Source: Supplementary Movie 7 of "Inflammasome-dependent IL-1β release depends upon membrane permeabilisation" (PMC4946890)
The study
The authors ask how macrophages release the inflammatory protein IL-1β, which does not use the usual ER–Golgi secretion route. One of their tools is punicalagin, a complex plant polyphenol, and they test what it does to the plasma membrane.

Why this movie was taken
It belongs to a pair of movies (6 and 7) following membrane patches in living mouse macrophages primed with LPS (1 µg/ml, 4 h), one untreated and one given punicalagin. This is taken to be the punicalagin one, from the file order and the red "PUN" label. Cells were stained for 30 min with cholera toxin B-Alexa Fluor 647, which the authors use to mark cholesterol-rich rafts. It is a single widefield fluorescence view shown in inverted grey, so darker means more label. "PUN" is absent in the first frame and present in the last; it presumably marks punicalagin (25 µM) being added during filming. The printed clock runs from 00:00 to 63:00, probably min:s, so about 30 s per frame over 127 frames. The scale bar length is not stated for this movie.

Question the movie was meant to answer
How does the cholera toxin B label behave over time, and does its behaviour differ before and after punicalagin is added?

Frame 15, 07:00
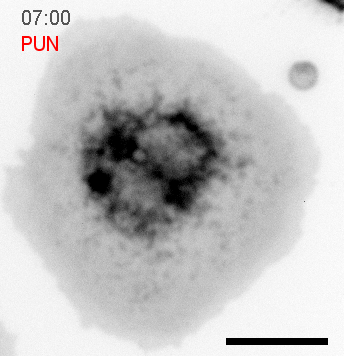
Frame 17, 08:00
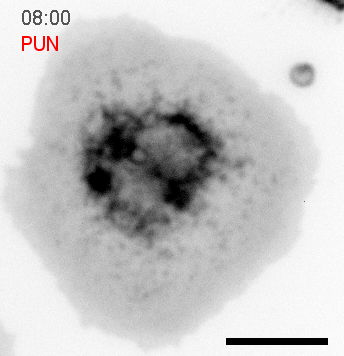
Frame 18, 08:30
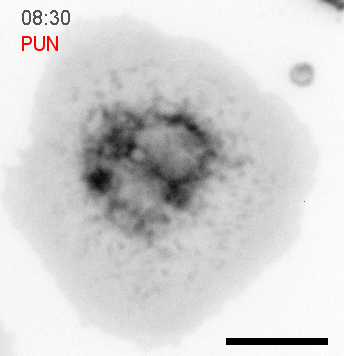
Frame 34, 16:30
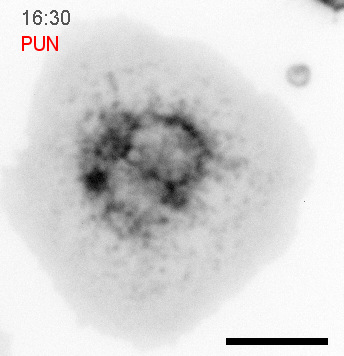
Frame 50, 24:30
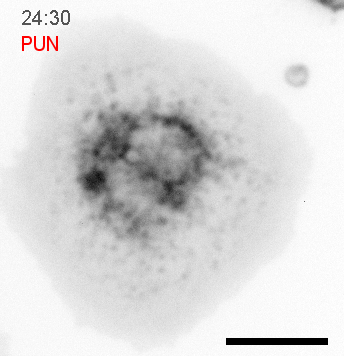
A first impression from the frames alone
Punicalagin is followed by arrest of toxin-bearing membranes deep in the cell as well as in the periphery. Seen: before the PUN mark the fine puncta rearrange within minutes. Slowing is detectable by 08:00, and from about 16:30 to 63:00 the same constellation persists, near the nuclei and far out alike. Established: cholera toxin B is endocytosed, so many of these puncta, especially those near the nuclei, are probably internal. Inference: a large polar polyphenol outside the cell would be expected to act on the surface, so fast and sustained immobilisation of internal compartments suggests more than surface raft stabilisation. Candidates are energy or motor failure, cytoplasmic stiffening, or a fixative-like action. This also matters for how punicalagin's block of IL-1β release is read. Even passive jostling seems suppressed, which favours tethering or stiffening over motor loss alone.

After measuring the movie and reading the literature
Toxin-labelled spots stop moving after punicalagin, including centrally
In two of two filmed macrophages, toxin-labelled spots largely stopped rearranging within a few minutes of adding the plant compound punicalagin, near the nucleus as well as far out, although whether those central spots are inside the cell was not tested.

Two things remain untested and limit everything below: whether the toxin-labelled puncta are inside the cell, and what stops them. No surface quench, organelle marker, inert tracer or ATP measurement exists in these files.

Cholera toxin B labels GM1-rich membrane and is readily swallowed. The cells were stained for 30 min at 37 °C, so the dense perinuclear pool is probably endocytosed (established biology). The question is whether punicalagin stops only surface patches or that pool too.

Arrest is seen in 2 of 2 cells filmed across punicalagin addition and in 0 of 1 untreated cell. In the main movie, texture three minutes apart has a similarity of 0.38-0.58 before the mark, 0.82 by 08:30 and about 0.90 later, although the image is half as bright. Puncta re-found after three minutes rise from 15-24% to 64-66%, then 75-78%. Kymographs straighten at the label. Near-nuclear and far bands change together, and the zone beside the pool goes from 0.63 to 0.97. Drift, saturation, contrast and the brightness step, which scales empty background equally, do not explain this. Movie 9 reaches 0.93 near and far before ATP. In Movie 6, labelled "+ vehicle" in Fig. 7b, puncta wander throughout.

Several results weaken the case. Movie 9 slows partly before its label (30 s similarity 0.77 to 0.88), and its puncta count reaches 72-75% only after ATP. Movie 6 also becomes gradually more similar, and its outermost rim overlaps the treated cell's. Arrest in the main movie takes many minutes to become complete. There is one cell per condition.

The paper reports the arrest, as plasma-membrane rafts, from brightness in one peripheral box. It does not examine the perinuclear region. My inference that endocytosed carriers are arrested stands at about 65-70%. In Movie 8 the pool stays within the outline of a ballooned cell, but a projection cannot exclude label on the top or bottom surface.

Permanent fixation looks unlikely: the pattern in Movie 9 loosens after ATP, Movie 5 cells change shape, and the authors report washout reversibility. Energy loss, which freezes starved yeast, remains possible; tannins are not uniformly membrane-stiffening. Suppression of passive jostling, and tethering over motor loss, cannot be judged at 30 s sampling.

What is left as new is modest: near-nuclear structures stop along with the periphery. Stripping surface toxin and tracking lysosomes or inert particles under vehicle, punicalagin and washout would decide it.

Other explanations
1. Surface-only raft immobilisation (the authors' reading), about 25%. For: a large polar ligand; detergent protection and blocked PS flip reported; puncta never shown to be internal. Against: zones hugging the perinuclear pool stop as early and as completely as the periphery.

2. Solution addition, temperature or illumination change alone, about 10%. For: brightness halves with PUN in both PUN movies. Against: Fig. 7b labels the Movie 6 cell "+ vehicle" with the same arrow and it does not arrest; the addition is not printed in Movie 6.

3. Gradual slowing from light exposure or time on the stage, about 7%. For: Movie 9 slows partly before the label and Movie 6 slowly becomes more similar. Against: the steep change sits at the label in both PUN movies, and Movie 6 never nears the near-band values of 0.94-0.97.

4. Focus, noise or bleaching artefact, about 2%. Contrast maintained, drift corrected, kymographs straight.

5. Whole-cell fixation or rigor, about 10%. For: main edge change per 3 min falls 1.55% to 0.58% (first window contains the stage jump; Movie 6 falls 2.48% to 1.36-1.74%). Against: Movie 9 after ATP, Movie 5 shape change (19.4% against 24.2% untreated, both inflated by focus and translation), reported washout.

6. Motor loss versus tethering or stiffening: not separable at 30 s sampling and about 0.5 px error. The first reader's preference for tethering is not supported.

Rivals 1, 5 and 6 concern site or mechanism and overlap, so percentages do not sum to 100.

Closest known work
NEAREST: PMC4946890 (source; opened, passages and Fig. 7). Same movie and same arrest, read as plasma-membrane raft stabilisation. Left as new: the measurement that near-nuclear structures stop with the periphery, and the untested inference that endocytosed carriers are arrested.

PMC4850707 (opened, passages): energy-depleted yeast lose organelle and tracer mobility through acidification and a solid-like cytoplasm; motor or cytoskeleton loss only partly explains it. Same: global arrest. Differs: yeast, starvation, no polyphenol.

PMC9698758 (opened, passages): two hydrolysable tannins, one an ellagitannin, increase S. aureus membrane fluidity. Related chemistry, opposite direction, bacteria; speaks against simple generalisation that tannins stiffen membranes.

PMC11082947 (not opened, listing): punicalagin damages the Vibrio envelope and lowers intracellular ATP; only a lead for the energy idea.

PMC7284711 (not opened, listing): punicalagin, pyroptosis and TXNIP/NLRP3 in diabetic kidney; no motion.

Ten title/abstract searches found no paper on punicalagin or another tannin arresting endosome motion in mammalian cells; weak evidence of absence.

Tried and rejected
- Block matching in the saturated core gave 2-9 usable blocks before PUN; replaced by saturation-masked distance bands. Movie 9's core stays unusable before PUN.
- Main f11-f12 similarity of 0.32 is a stage jump beyond the ±4 px search.
- Movie 9 edge change of 5.8% in f15-23 probably reflects the threshold during the brightness step; not used.
- Movies 4/5 outline change (24.2% untreated, 19.4% PUN, f1-10) is inflated by focus and translation; weak evidence only.
- Movie 8 ballooning as proof that the pool is internal: downgraded, since a widefield projection cannot exclude top or bottom surface label.
- Passive jostling: not testable at 30 s sampling.
- Scale bar length not stated for this movie; distances are in pixels.

